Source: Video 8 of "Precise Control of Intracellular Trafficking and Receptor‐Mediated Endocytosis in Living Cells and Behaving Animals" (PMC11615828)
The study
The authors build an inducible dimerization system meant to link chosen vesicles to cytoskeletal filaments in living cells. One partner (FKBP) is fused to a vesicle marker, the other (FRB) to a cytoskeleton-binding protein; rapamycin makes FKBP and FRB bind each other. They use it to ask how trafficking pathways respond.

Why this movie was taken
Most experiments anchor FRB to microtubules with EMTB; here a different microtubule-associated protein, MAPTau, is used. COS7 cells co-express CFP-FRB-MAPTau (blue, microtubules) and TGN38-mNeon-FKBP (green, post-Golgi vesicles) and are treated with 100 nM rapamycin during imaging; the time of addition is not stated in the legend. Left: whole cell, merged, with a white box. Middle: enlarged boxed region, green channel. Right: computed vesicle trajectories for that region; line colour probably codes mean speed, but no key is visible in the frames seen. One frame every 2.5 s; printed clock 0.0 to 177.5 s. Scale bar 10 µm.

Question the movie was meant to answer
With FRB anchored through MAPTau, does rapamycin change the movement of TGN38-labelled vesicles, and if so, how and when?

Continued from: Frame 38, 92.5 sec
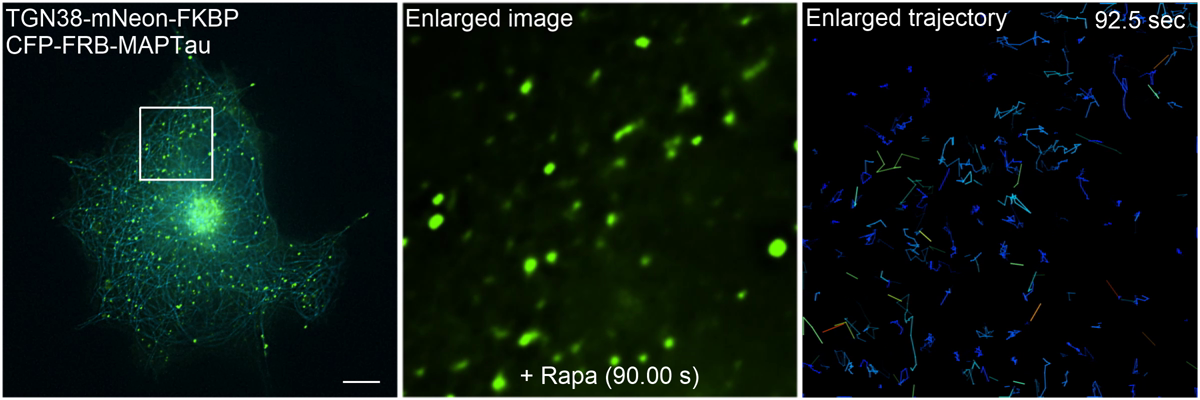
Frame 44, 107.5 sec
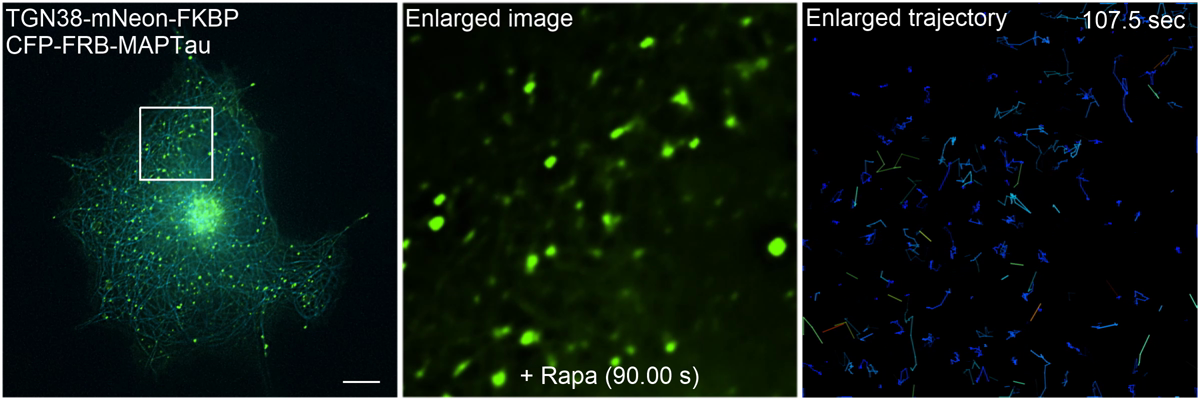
Rapamycin now damps the whole population of post-Golgi carriers. A typical bright carrier's shift per 2.5 s falls from about 0.12 µm before addition to 0.06 µm by 92.5-100 s and 0.05 µm by 107.5 s, and the rest of the cell quietens too. Loss of jitter as well as runs, in step with the drug, is what FKBP-FRB bridges to tau should produce. One carrier creeps about 0.25 µm by 97.5 s and then holds, as if its slack had been taken up.

Arrest is not yet complete. In the sparse region near one edge of the box, a dim punctum runs outward about 1.1 and 1.3 µm by 102.5 s and then stops. The small carrier that had lingered there probably takes steps of about 1.6 and 1.9 µm by 105 and 107.5 s. These carriers may still hold too few bridges.

Meanwhile faint, filament-like TGN38 signal begins to appear between the bright carriers from about 95 s. Small vesicles or tubules, or TGN38 in diffuse membrane, are probably being drawn along tau-coated microtubules. Held carriers still turn and reshape: one becomes roughly triangular and another spreads into a V, perhaps stretched by attachments to several microtubules.

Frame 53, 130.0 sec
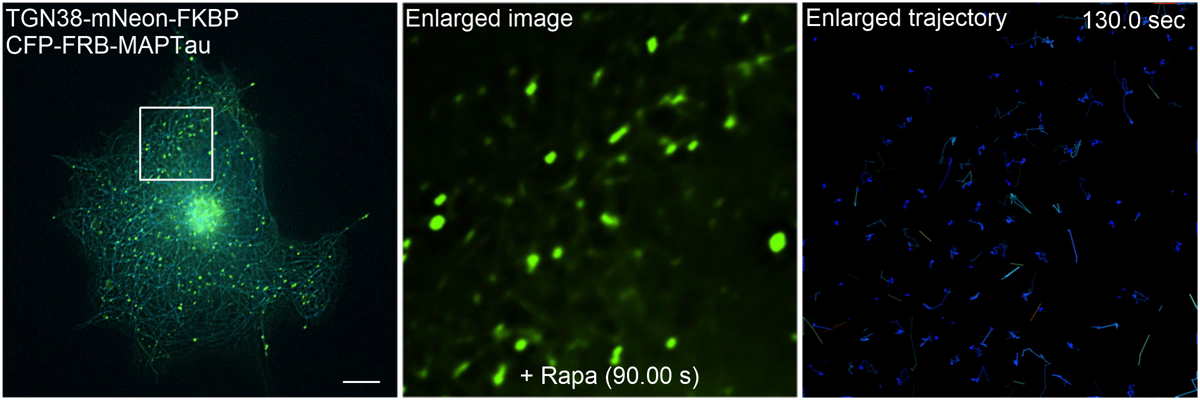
Nearly all post-Golgi carriers now look held at fixed sites, and the case for rapamycin-bridged tethering to tau is strong. Those inside the boxed region stay within a few tenths of a micron for 22.5 s, with typical shifts under 0.05 µm per interval, far below the steady level before the drug. One bright straggler at the box's edge still moves outward, including about 1.3 µm between 122.5 and 125 s, and then stops by about 127.5 s, so late carriers are being caught too. The microtubules look intact, so loss of tracks is an unlikely cause.

Filament-like TGN38 signal between the carriers keeps strengthening, as expected if membrane carrying FKBP is being zipped onto tau-coated microtubules.

Held carriers still change shape. The triangular one spreads into a lobed body nearly 2 µm long, while the bent one straightens into a rod. A neighbour shows a small punctum about 0.5 µm away by 120 s that stays close through 130 s, so any fission did not lead to dispersal. Residual motor pulling, or more bridges drawing membrane along microtubules, could do this.

A few longer tracks, apparently from dim puncta, suggest incomplete arrest or mislinking.

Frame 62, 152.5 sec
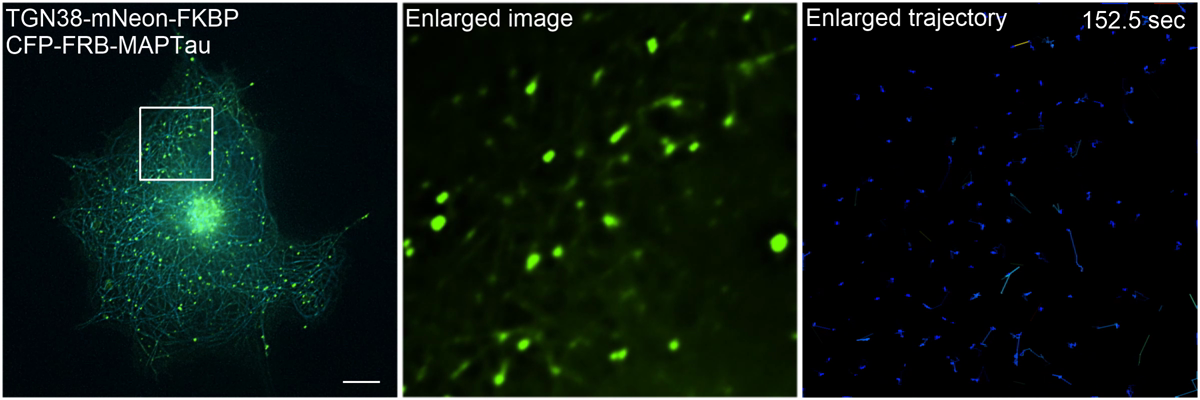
Arrest of the post-Golgi carriers has persisted and now includes many dim puncta. A full minute after rapamycin, the bright carriers still sit within a few tenths of a micron of their 130 s positions, and most tracks have shrunk to near-points as older paths fade. With microtubules and the Golgi-like cluster still in place, FKBP-FRB bridges to tau are the best explanation, although this movie has no solvent-only control.

A two-lobed carrier shows how such a hold may work. One lobe stays almost fixed while the other swings by several tenths of a micron, turning the body from steep to nearly flat by 150 s. Probably one end is firmly bridged while the other is pulled by a motor or gains bridges to a crossing microtubule. The bent carrier in the middle shortens into a compact body without leaving its site.

A short, apparently fast track appears by 137.5 s near the box's peripheral edge, so a few carriers may still escape, unless dim puncta were mislinked.

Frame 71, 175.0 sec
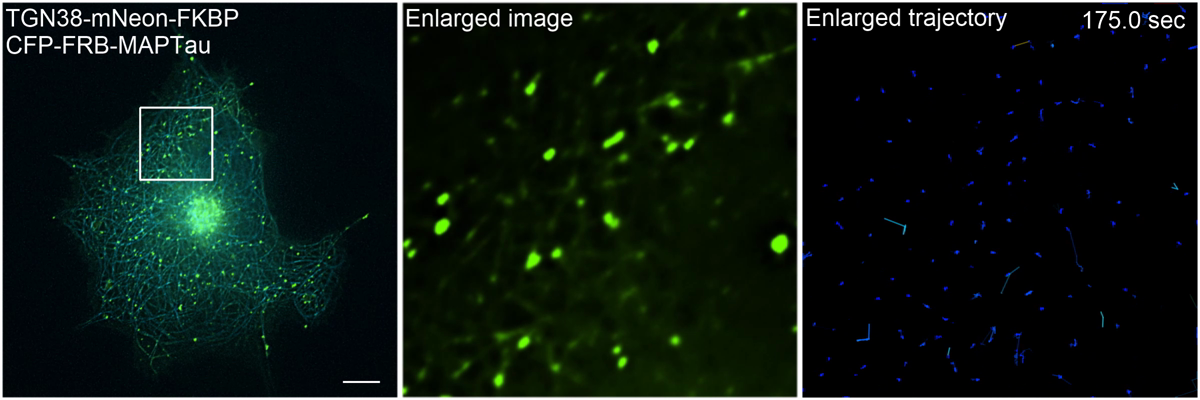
The post-Golgi carriers remain arrested 85 s after rapamycin, as expected if FKBP-FRB bridges to tau are outlasting the motors' pulls. Bright carriers shift only about 0.2-0.3 µm or less over 22.5 s, none makes a long run, and the microtubules and Golgi-like cluster stay in place.

The hold still leaves some freedom. The two-lobed carrier stays nearly flat until about 162.5 s, then keeps turning in the same direction, reaching a steep tilt on the other side by 167.5 s. Its lobes part from about 0.4 to 0.65 µm by 175 s while its centre hardly moves. Both lobes now shift, so a single firmly fixed end no longer explains the motion; two linked vesicles, or a body held near its middle and pulled along crossing microtubules, would fit better. The compact carrier in the middle reopens into a bent shape without leaving its site.

A new track of about 1 µm at 165 s, and another later, have no matching carrier and probably join neighbouring stationary signals. Overall, tau anchoring suppresses transport within tens of seconds of rapamycin, from a baseline that had been steady until the drug was added.

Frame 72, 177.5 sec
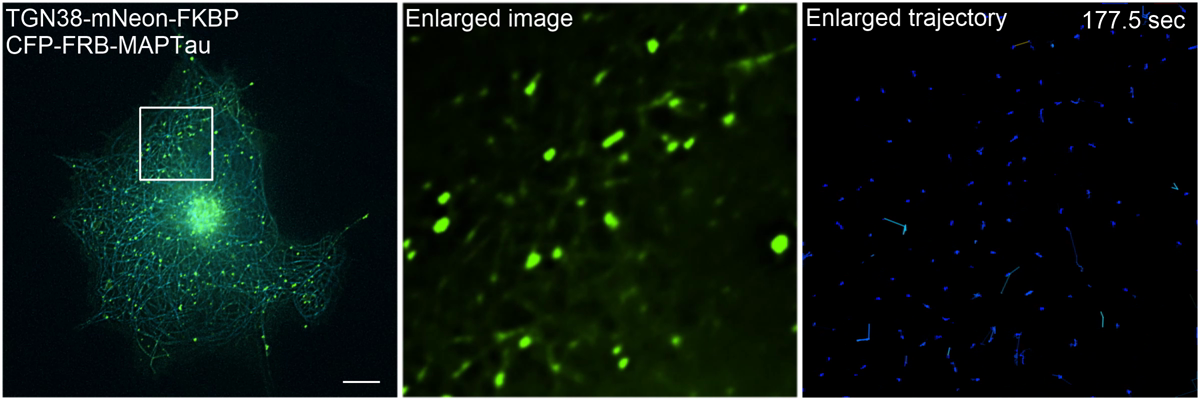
The post-Golgi carriers stay arrested to the end of the movie, 87.5 s after rapamycin. Bright carriers hold their places within about 0.1-0.2 µm, and the dim puncta that can be followed hold too. The only visible adjustment is the bent carrier in the middle partly closing its notch, which is small enough to be ordinary wobble of a held body.

Across the whole cell, carriers remain scattered along intact microtubules out to the tips, without gathering at the Golgi-like cluster. That fits FKBP-FRB bridges locking each carrier where it was caught, rather than one motor winning and moving the population.

The movie therefore supports tau as a workable anchor: the carriers' typical shift per frame drops about threefold, most of it within 10 s of addition, and the last clear run, by a straggler at the box's edge, ends about 37 s after it. Movement was steady for 90 s of identical imaging before the drug, so gradual decline or light damage explains the drop poorly, although only a solvent-only control could exclude an effect of the addition itself.

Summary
Post-Golgi carriers marked by TGN38-mNeon-FKBP move along microtubules that carry CFP-FRB-MAPTau. Before rapamycin, most carriers jittered or paused while a few made motor-driven runs. The clearest came from outside the boxed region, entered at 25 s and reached about 1.2 µm/s toward the Golgi-like cluster, probably by dynein; others moved outward, plausibly by kinesin, including one at 0.65-0.9 µm/s at 80-85 s. Runs were sporadic, but the typical shift of a bright carrier, about 0.12 µm per 2.5 s, did not decline over the 90 s baseline.

Rapamycin was added at 90 s. The typical shift halved by 92.5-100 s and settled near 0.04 µm by about 110 s. A few stragglers still ran: two small carriers at 97.5-107.5 s and one bright carrier at the box's edge, which stopped at about 127.5 s. Through 177.5 s the rest stayed at their sites while some rotated or bent. Microtubules remained visible and carriers stayed dispersed, so the likely mechanism is many FKBP-FRB bridges holding each carrier to nearby tau against its motors. The bridges themselves are not visible. Stalls before 90 s were drug-independent.

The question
Yes: after rapamycin, TGN38 carriers lose both long runs and most of their jitter and become largely fixed in place. The effect begins within about 5 s, most of it is present by 10 s, and the last clear run ends about 37 s after addition. The 30 and 70 s frames show baseline tracks that are long, branched and sometimes fast; the 107.5 s trajectory panel still includes older paths; the 177.5 s frame shows mostly point-like tracks. The same quietening appears across the whole cell, not only in the boxed region. This movie has no solvent-only or FKBP-lacking control, but in the paper's companion movies with EMTB as anchor, TGN38 carriers keep moving after DMSO, and TGN38 without FKBP keeps moving after rapamycin. One tau cell is shown, so the variability of the effect remains unknown. The image stamped 32.5 s repeats the one at 30 s and is not a pause.

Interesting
First, large carriers at two sides of the boxed region barely move from 0 to 177.5 s. Their early immobility is clear, but its cause is not: they could be endosomes, docked carriers or tau-stalled vesicles. Endosomal markers and lower tau expression would help distinguish these.

Second, held carriers still pivot. One two-lobed body turned from steep through flat to a steep tilt on the other side by 167.5 s, its lobes slowly parting while its centre stayed put. Two linked vesicles, or a body held near its middle and pulled along crossing microtubules, would fit, though thermal motion could contribute. Faster imaging with acute dynein or kinesin inhibition could test it.

Third, faint TGN38 signal becomes filament-like from about 95 s and keeps strengthening. Small vesicles, tubules or diffuse TGN38 membrane are probably recruited onto tau-coated microtubules. Confidence is moderate: the CFP signal and its sharpness hardly change, so a focus shift or constant CFP bleed-through is a poor explanation. No such rise appears in the companion DMSO or FKBP-lacking movies, and a rise does appear for TGN38 with EMTB after rapamycin. Measuring TGN38 overlap with single microtubules, with a non-binding FRB control, would test it.

